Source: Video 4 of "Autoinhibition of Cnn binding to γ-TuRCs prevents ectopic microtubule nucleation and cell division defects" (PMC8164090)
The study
The authors work on Centrosomin (Cnn), a Drosophila protein that tethers γ-tubulin ring complexes, which nucleate microtubules. They test how the N-terminal region, which differs between the centrosomal isoform (Cnn-C) and the testes-specific isoform (Cnn-T), affects binding to these complexes. In one assay, mRNA injected into unfertilised Drosophila eggs is translated into Cnn carrying phosphomimetic mutations that make it assemble into artificial, centrosome-like scaffolds in the cytosol.

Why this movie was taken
It is part of the description of scaffolds with the Cnn-T N-terminal region, here unusually large ones. Green is GFP-tagged Cnn-T scaffold; magenta is Jupiter-mCherry, a microtubule-binding protein that marks microtubules; overlap looks white. Single merged panel, live confocal imaging at about 20°C. The methods give one frame per 30 s for movies of scaffolds organising microtubules; no clock is printed, and the file seems to repeat each time point over many video frames. Scale bar 10 µm.

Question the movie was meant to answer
How are microtubules and Cnn-T scaffolds physically related to each other over time?

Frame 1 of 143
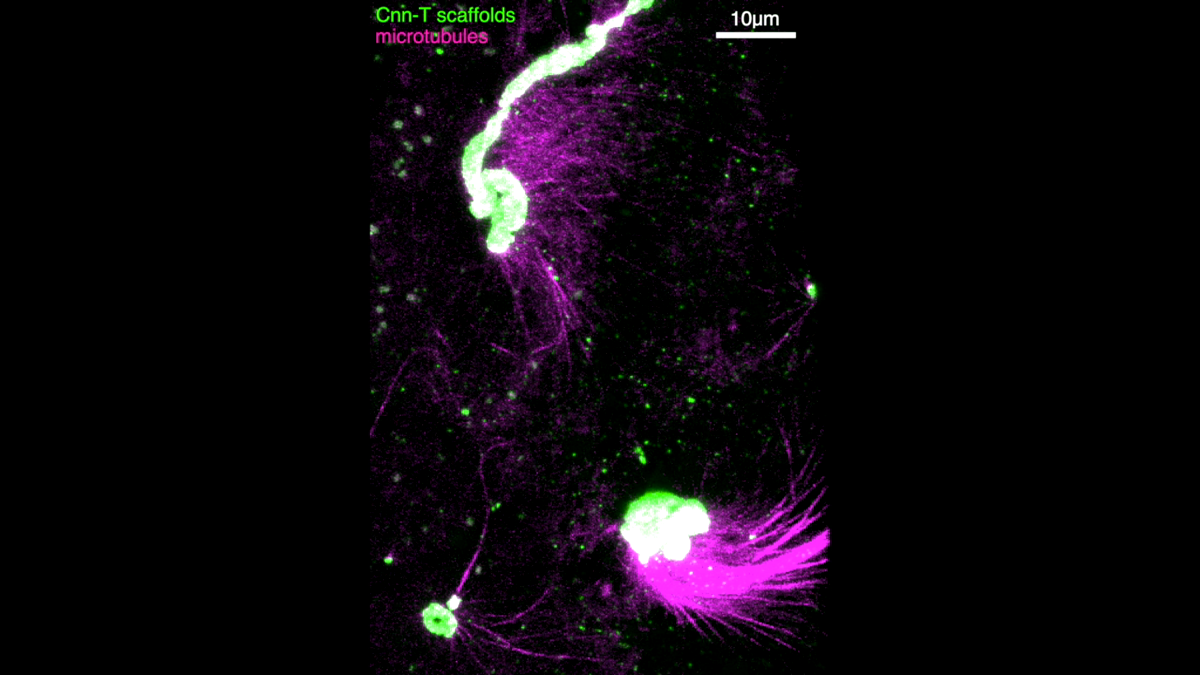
The cytoplasm of an unfertilised Drosophila egg, which lacks the sperm-derived centrioles that would seed centrosomes, is here building artificial centrosome-like scaffolds. Injected mRNA supplies phosphomimetic Cnn, which self-assembles without centrioles; its Cnn-T N-terminal region should recruit γ-tubulin ring complexes. In centrosomes generally, these complexes template microtubules and cap their minus ends, so plus ends grow outward. γ-Tubulin is not labelled, so nucleation has to be inferred from where microtubules, reported by Jupiter-mCherry, meet Cnn. The movie can test whether those contacts persist and whether microtubules move or reshape the scaffolds.

Assembly is already well advanced: Cnn-T forms a rope tens of micrometres long with a curled end, a lobed mass about 10 µm across, a small ring-like body and many cytosolic puncta. Microtubules are attached asymmetrically. The lobed mass sends a dense, curved plume from one flank, where Jupiter signal also overlaps the scaffold most strongly, while its opposite face is nearly bare. The rope carries a finer array mainly along one side, and the ring has only a few long bundles. This polarity probably reflects uneven nucleation or anchoring, or arrays swept together by motors or cytoplasmic flow; one frame cannot separate these. Saturated overlap also cannot show whether microtubules penetrate the scaffold or coat it.

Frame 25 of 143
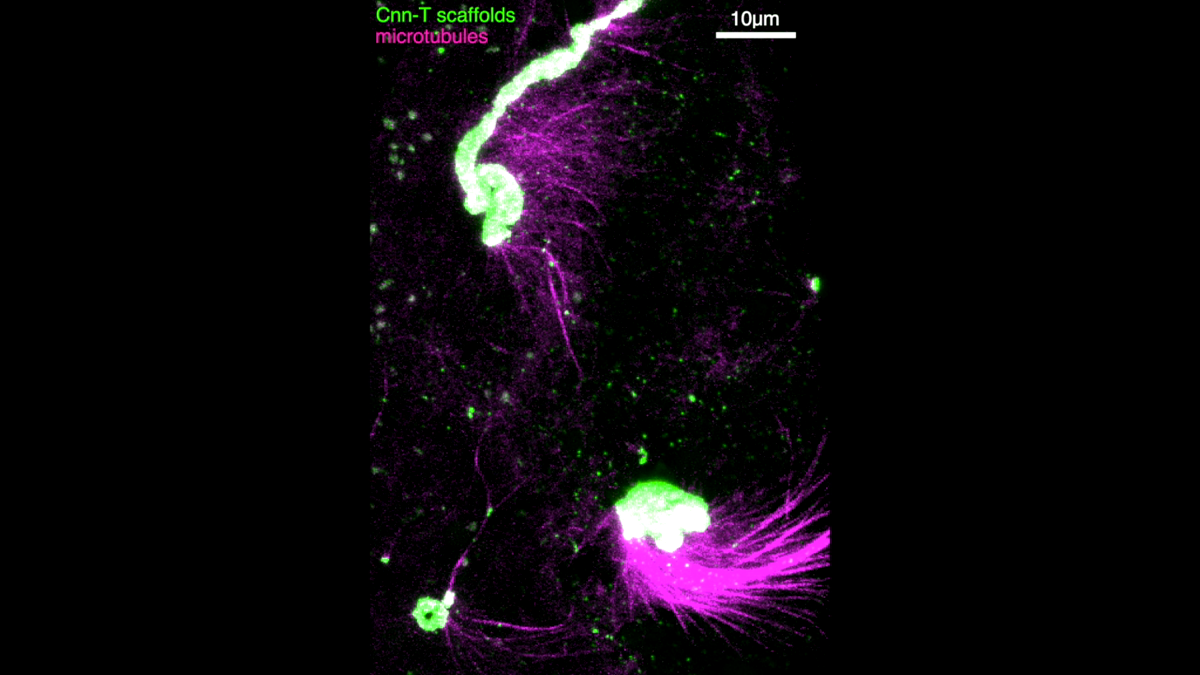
The lobed Cnn-T mass is already turning, by roughly 15° clockwise over this first interval, and its plume turns with it on the same flank. The bare face keeps its place on the scaffold, so the asymmetry belongs to the scaffold and its array rather than to a fixed direction in the cytoplasm. All the scaffolds shift by about 1 µm with a shared component, which fits common drift or flow, but their paths already diverge and drift alone would not rotate the mass. Torque from microtubules or motors, or a local swirl, would.

The other arrays remodel while staying attached to the same scaffolds. Below the rope's curled end, a bundle that hooked back on itself has given way to a straighter, longer one, and the ring's bundles have swung into a tighter sweep. The small scaffold at the far side has lost most of its long bundle. Growth, shrinkage, sliding and movement out of focus could all contribute.

The long bundle from the ring's bright satellite now forks at a Cnn-T punctum that earlier lay beside it. The punctum may be nucleating or tethering the side branch, though a crossing microtubule would look the same.

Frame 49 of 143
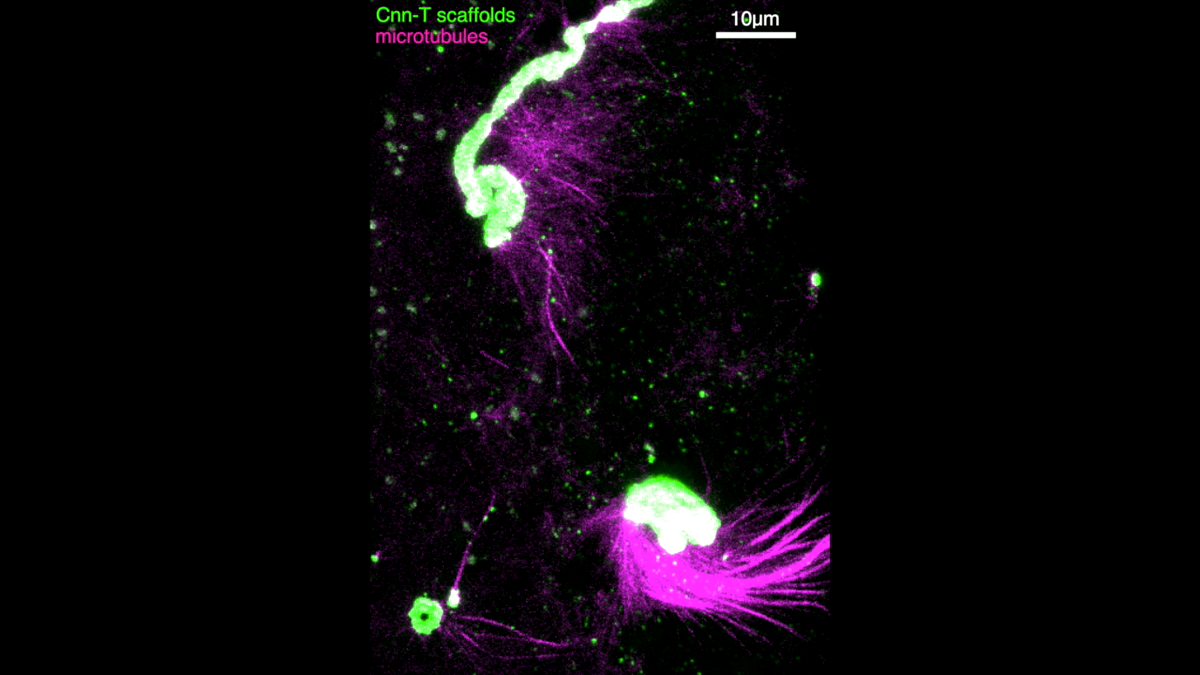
The Cnn-T scaffolds now clearly move relative to one another while keeping their microtubules, which suggests the contacts can withstand some mechanical displacement. The lobed mass travels about 1 µm and turns roughly another 20° clockwise, faster than before, and its dense plume stays on the same flank and turns by about the same angle. The ring and its bright satellite separate, opening a gap; the long bundle stays with the satellite, so that small scaffold is its likelier anchor.

Puncta beside the lobed mass's bare face shift along with it, so local cytoplasmic flow could carry them all; pushing or pulling by microtubules and motors remains possible but unproven.

The satellite's bundle has lost its fork and now fades just beyond the punctum, which stays on it. The branches may have depolymerised, detached or left focus, which weakens the case for stable branching there. A faint filament now appears beside the lobed mass's sparse face, too little to change its overall polarity.

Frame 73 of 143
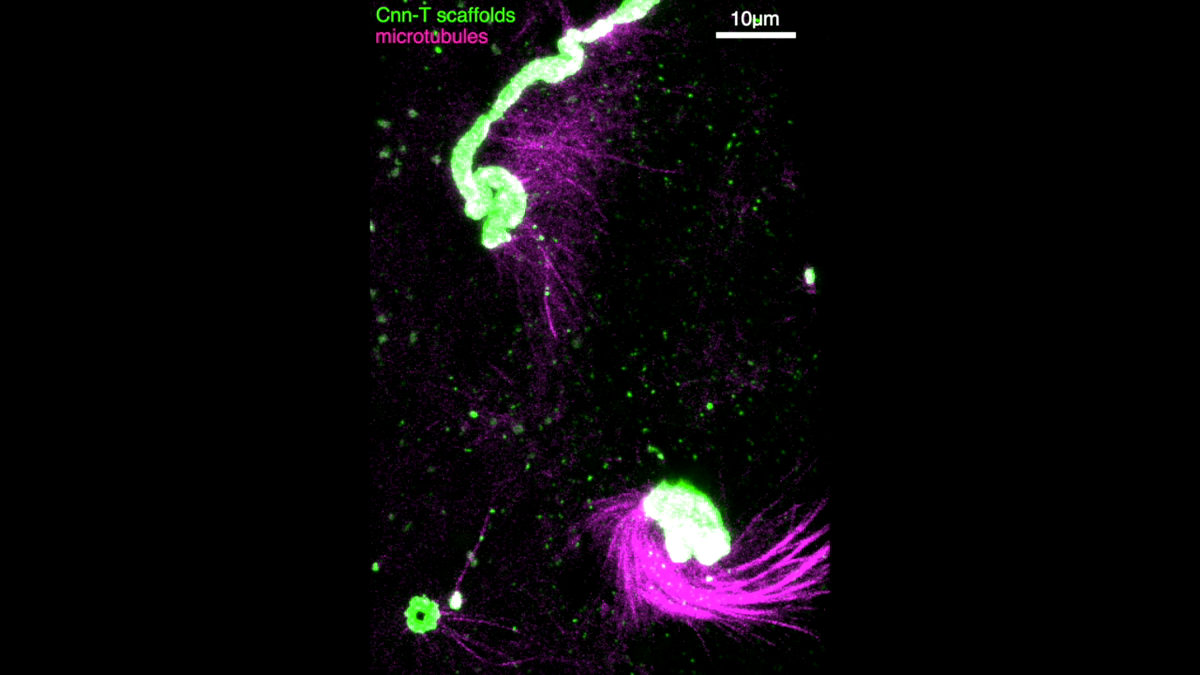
The lobed Cnn-T mass and its microtubule array keep turning together by matching amounts, which suggests they are mechanically coupled. The mass rotates clockwise by about another 20° and shifts roughly 2 µm. Its plume keeps the same flank: microtubules at one edge sweep outward, and the bright scaffold fragment beneath the mass moves opposite to the mass's sideways shift, as expected for turning. Puncta embedded in the plume follow a similar path, so the array is probably carried around rather than rebuilt on a new face. Unbalanced motor or microtubule forces could supply the torque, but a local cytoplasmic swirl would do the same.

Elsewhere, bundle ends are dynamic while bases stay put. The satellite's bundle and the one below the rope's curl first reach further, then shorten or fade, and the outer half of the ring's long bundle fades late while its inner part remains. Plus-end growth and shrinkage fits this, though movement out of focus could contribute, and Jupiter signal is slowly declining across the whole field. A Cnn-T punctum on the satellite's bundle probably slides about 2 µm toward the satellite, as minus-end-directed transport would predict if the satellite holds the minus ends. The rope keeps its one-sided array and its kink tightens, so the scaffold can flex without losing microtubules.

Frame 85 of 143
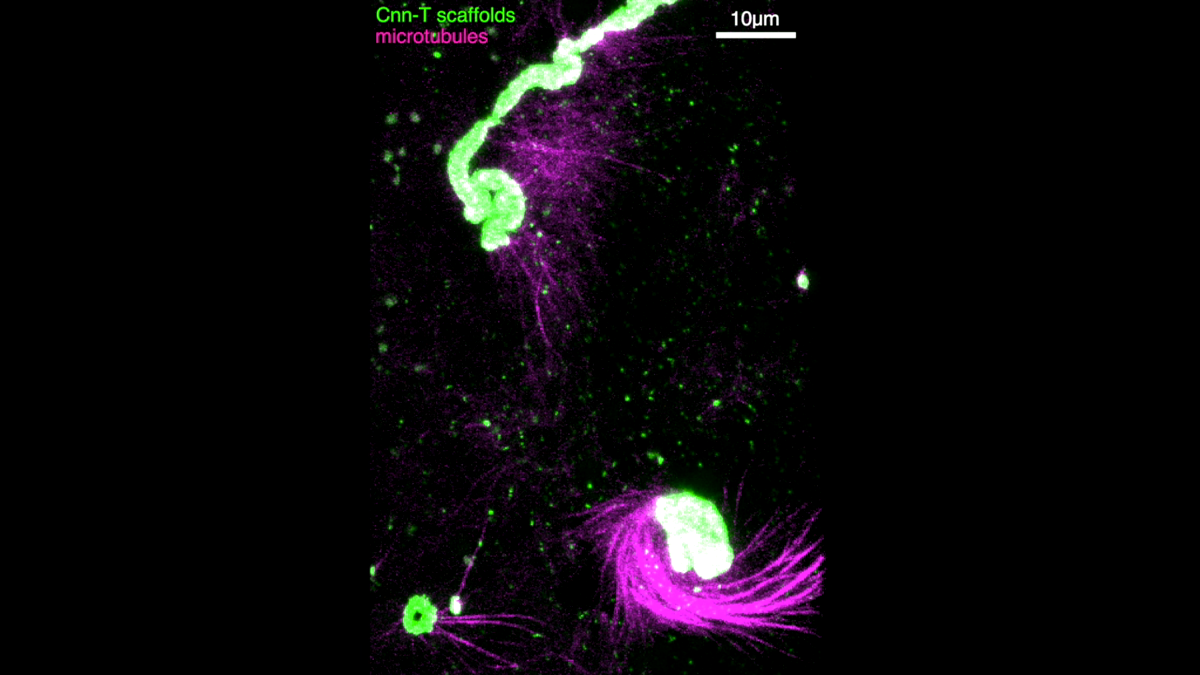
The lobed mass and its microtubules near the scaffold keep turning at the same rate. The mass rotates roughly another 10° clockwise and shifts about 2 µm, while the fragment on its underside again moves opposite to the mass's sideways shift and the plume stays on the same flank. A stray Cnn-T aggregate just beyond the bare face moves less, and puncta farther off follow other paths, so uniform drift cannot explain the turning. Forces on the array or a local swirl remain possible.

The plume's outer microtubules splay more widely, and two thin filaments now lie beside the bare face. Their bases are not clearly on the scaffold, so they may come from the plume's edge.

The ring's bundles, which had dimmed but never vanished, brighten sharply on the same side and run closer together, without reaching further than before. Gathering of microtubules into tighter bundles or a return to focus would explain this better than regrowth of long microtubules, and it weakens the case that the earlier fading was depolymerisation. The satellite's bundle still links it to its puncta, and the rope's one-sided array persists.

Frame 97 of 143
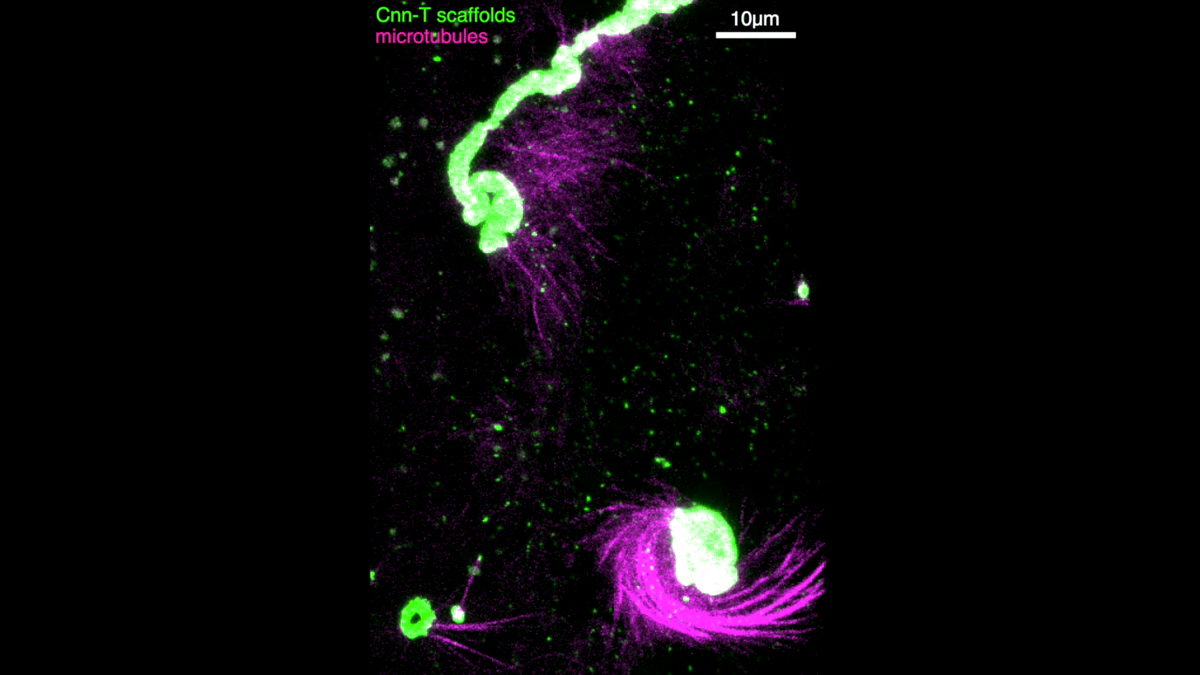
The lobed Cnn-T mass keeps turning, and its array no longer follows as a rigid body. The mass moves about 2 µm and turns roughly another 10° clockwise; the plume's edge at the scaffold's corner fans up and keeps pace, but the plume as a whole swings only about half as far and its far ends, on the other side of the mass, do not turn. The array is therefore bending round the scaffold, as filaments held near it and dragged or entangled farther out would, while most of the opposite face stays bare. The fragment on the underside again shifts opposite to the mass's sideways motion. The stray aggregate beyond the bare face and the far-side scaffold move only about 1 µm, so shared flow may explain part of the motion, with extra force or a local swirl on the mass.

Elsewhere, distal microtubule ends change. The satellite's bundle has drawn back past the Cnn-T punctum where it once forked, leaving that punctum free in the cytosol, and now ends at another punctum nearer the satellite; shrinkage fits, though loss of focus is possible. The ring keeps bundles on the same side. Microtubules splay out more distinctly beside the rope's curl, while the curl barely moves, so this remodelling does not require scaffold motion. A short bundle appears beside the far-side scaffold, possibly newly grown or newly in focus.

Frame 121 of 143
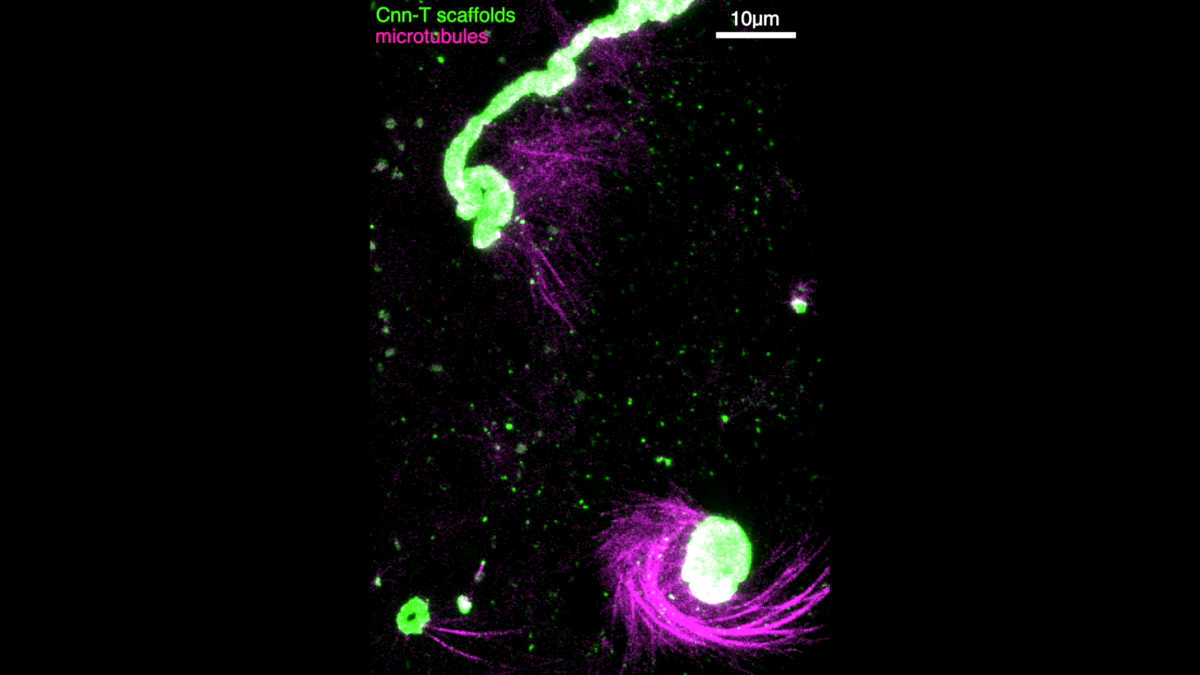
The lobed Cnn-T mass turns faster, and its array lags further behind. The mass shifts about 2 µm and rotates roughly another 30° clockwise in two time points, swinging its lower lobe under the body. The plume still joins the same corner as that corner rolls toward the formerly bare face, and the underside fragment and embedded puncta circulate the same way, but the plume near the scaffold swings only about half as far and its far ends stay where they were. The array is being wound round the mass, which implies bending or slipping between filaments. The stray aggregate beyond that face barely moves, so broad shared flow explains less of this than I suggested; unbalanced microtubule or motor forces, or a tight local swirl, fit better. The densest bundles run around the scaffold across a dimmer zone, so only some visibly touch it.

Smaller contacts look less stable. The satellite's bundle fades between scaffold and punctum, leaving a short piece at the punctum, which now lies about 2 µm nearer the satellite. The gap weakens the case for firm anchoring there, though lost focus is possible. The far-side scaffold moves about 2 µm and its Jupiter signal switches from below to above it, through rotation or new growth. The ring and rope keep one-sided arrays, with straighter bundles below the curl.

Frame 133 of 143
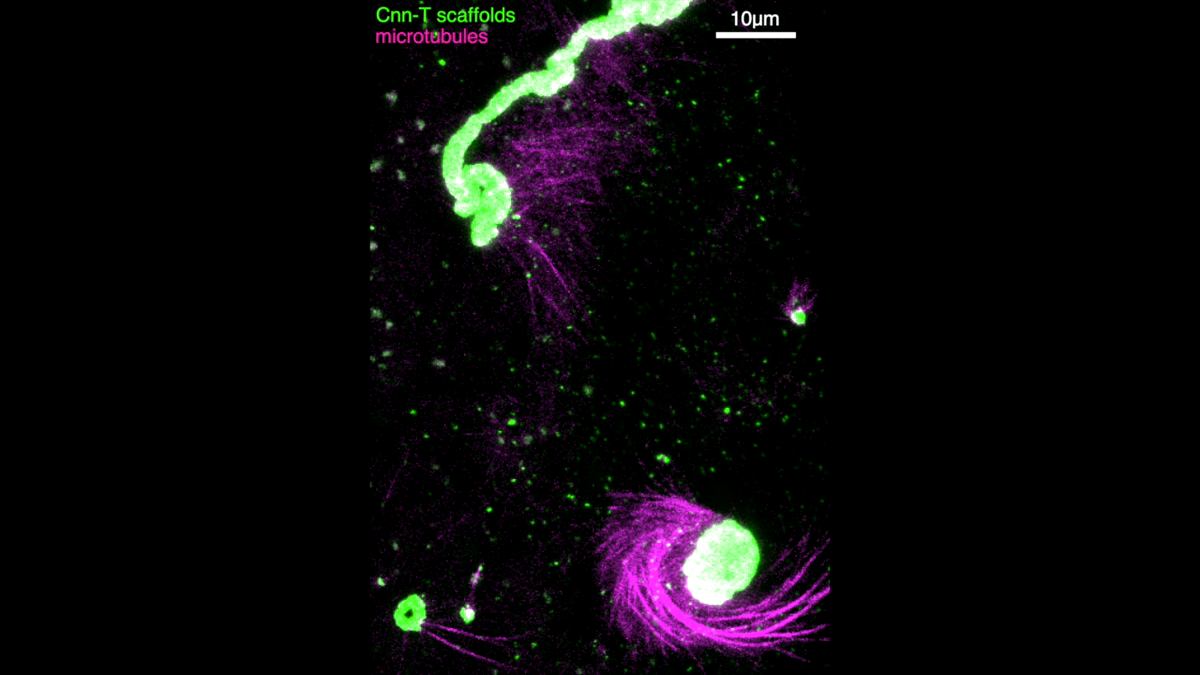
The lobed Cnn-T mass now turns almost in place and at its fastest. It rotates roughly another 20° clockwise in one time point while its centre moves less than 1 µm; the underside fragment and puncta in the plume circulate the same way, and the stray aggregate nearby barely shifts. The microtubules arc around the mass with their outer ends trailing the turn, and the plume again swings less than half as far as the scaffold. Drag on an array pulled round by the scaffold would do this, as would motors driving microtubules base-first and so propelling it; a tight swirl remains possible.

The far-side scaffold fits either force: it moves about 1.5 µm away from its tuft of microtubules, which trails behind and is now longer and more splayed, suggesting growth.

The satellite moves about 1 µm, and the short microtubule piece and its punctum shift the same general way by about half as much, with faint signal between them, while the free punctum beyond moves the opposite way. This partly restores the case for a link that I doubted last time. The rope and ring hardly move and keep their one-sided arrays, so microtubule attachment alone does not guarantee scaffold motion.

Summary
Phosphomimetic Cnn-T assembles centrosome-like scaffolds in egg cytosol and organises microtubules, presumably by recruiting γ-tubulin complexes, which are unlabelled here; artificial Cnn scaffolds are reported to recruit the complex component Grip75 (PMC10497398). The file holds 12 time points, each repeated for 12 frames, or 5.5 min if they are 30 s apart; times below assume this.

At the start, the rope, ring and lobed mass already carry lopsided arrays. The lobed mass turns clockwise in every interval, by roughly 130° in all. It turns about 35° over 0–2 min (frames 1–49) and about 90° over 2–5.5 min (frames 49–133), speeding up from about 15 to nearly 40° per min, and ends 8–9 µm from where it began. Until about 3.5 min (frame 85) the plume near the scaffold turns by the same angle; afterwards it lags while its far ends hardly turn, and the brush becomes an arc wound round the mass. The ring's bundles dim by frame 73, brighten at frame 85 on the same side and end shorter than they began, as the ring drifts about 4 µm away from them. The rope flexes, its kink tightening by frame 85 and opening by frame 133, yet it keeps its one-sided array. The far-side scaffold ends moving ahead of a microtubule tuft.

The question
Microtubules stay associated with Cnn-T scaffolds, mostly on one side, and accompany them as they move while distal ends remodel. The movie shows this association clearly, but its physical basis only partly. The lobed mass gives the strongest evidence: its near plume follows the same corner throughout and matches its turning at first (frames 1–85), then bends or slips (frames 97–133), so the coupling is compliant rather than rigid. The rope and ring show persistent sidedness (frames 1–133), and the far-side scaffold has a trailing tuft (frame 133). Anchoring is the likely explanation, but saturated overlap, a dim zone between scaffold and densest bundles, and intermittent satellite contacts prevent tracing most microtubules to the scaffold. Jupiter signal also declines across the field by about a quarter while GFP puncta do not dim, probably partly bleaching, so fading filaments are weak evidence for depolymerisation. Nucleation, and whether microtubules drive the motion, remain unproven.

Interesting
1. The lobed mass rotates faster and faster with microtubule ends trailing while a nearby aggregate barely shifts in the last minutes. Motors or microtubule pushing could generate torque on a lopsided array. In the paper's Video 1, a scaffold also travels with its array trailing behind. A local swirl is possible, and moving asters in frog egg cytoplasm carry their surroundings along (PMC7759381), so flow could be cause or consequence. Confidence: high for rotation, low for cause. Track inert beads, inhibit dynein or kinesin-1, and sever the plume by laser.

2. Large scaffolds keep one-sided arrays. Active γ-tubulin complexes may be clustered, or motors and flow may sweep microtubules to one side. Confidence: high for sidedness in this plane, low for cause. Image γ-tubulin and EB1 in three dimensions, then depolymerise microtubules and see whether regrowth starts all round.

3. Cnn-T puncta move with, and probably along, the arrays. The largest one in the plume circles the mass while closing from about 11 to 7 µm from its centre, and one on the satellite's bundle approaches the satellite by about 5 µm. They could be scaffold fragments, nucleation sites or minus-end-directed cargo; passive trapping is also possible. Confidence: high that they circle with the plume, moderate for inward motion, low for function. Photoconvert the mass to test shedding, and track puncta with γ-tubulin and EB1 during dynein inhibition.

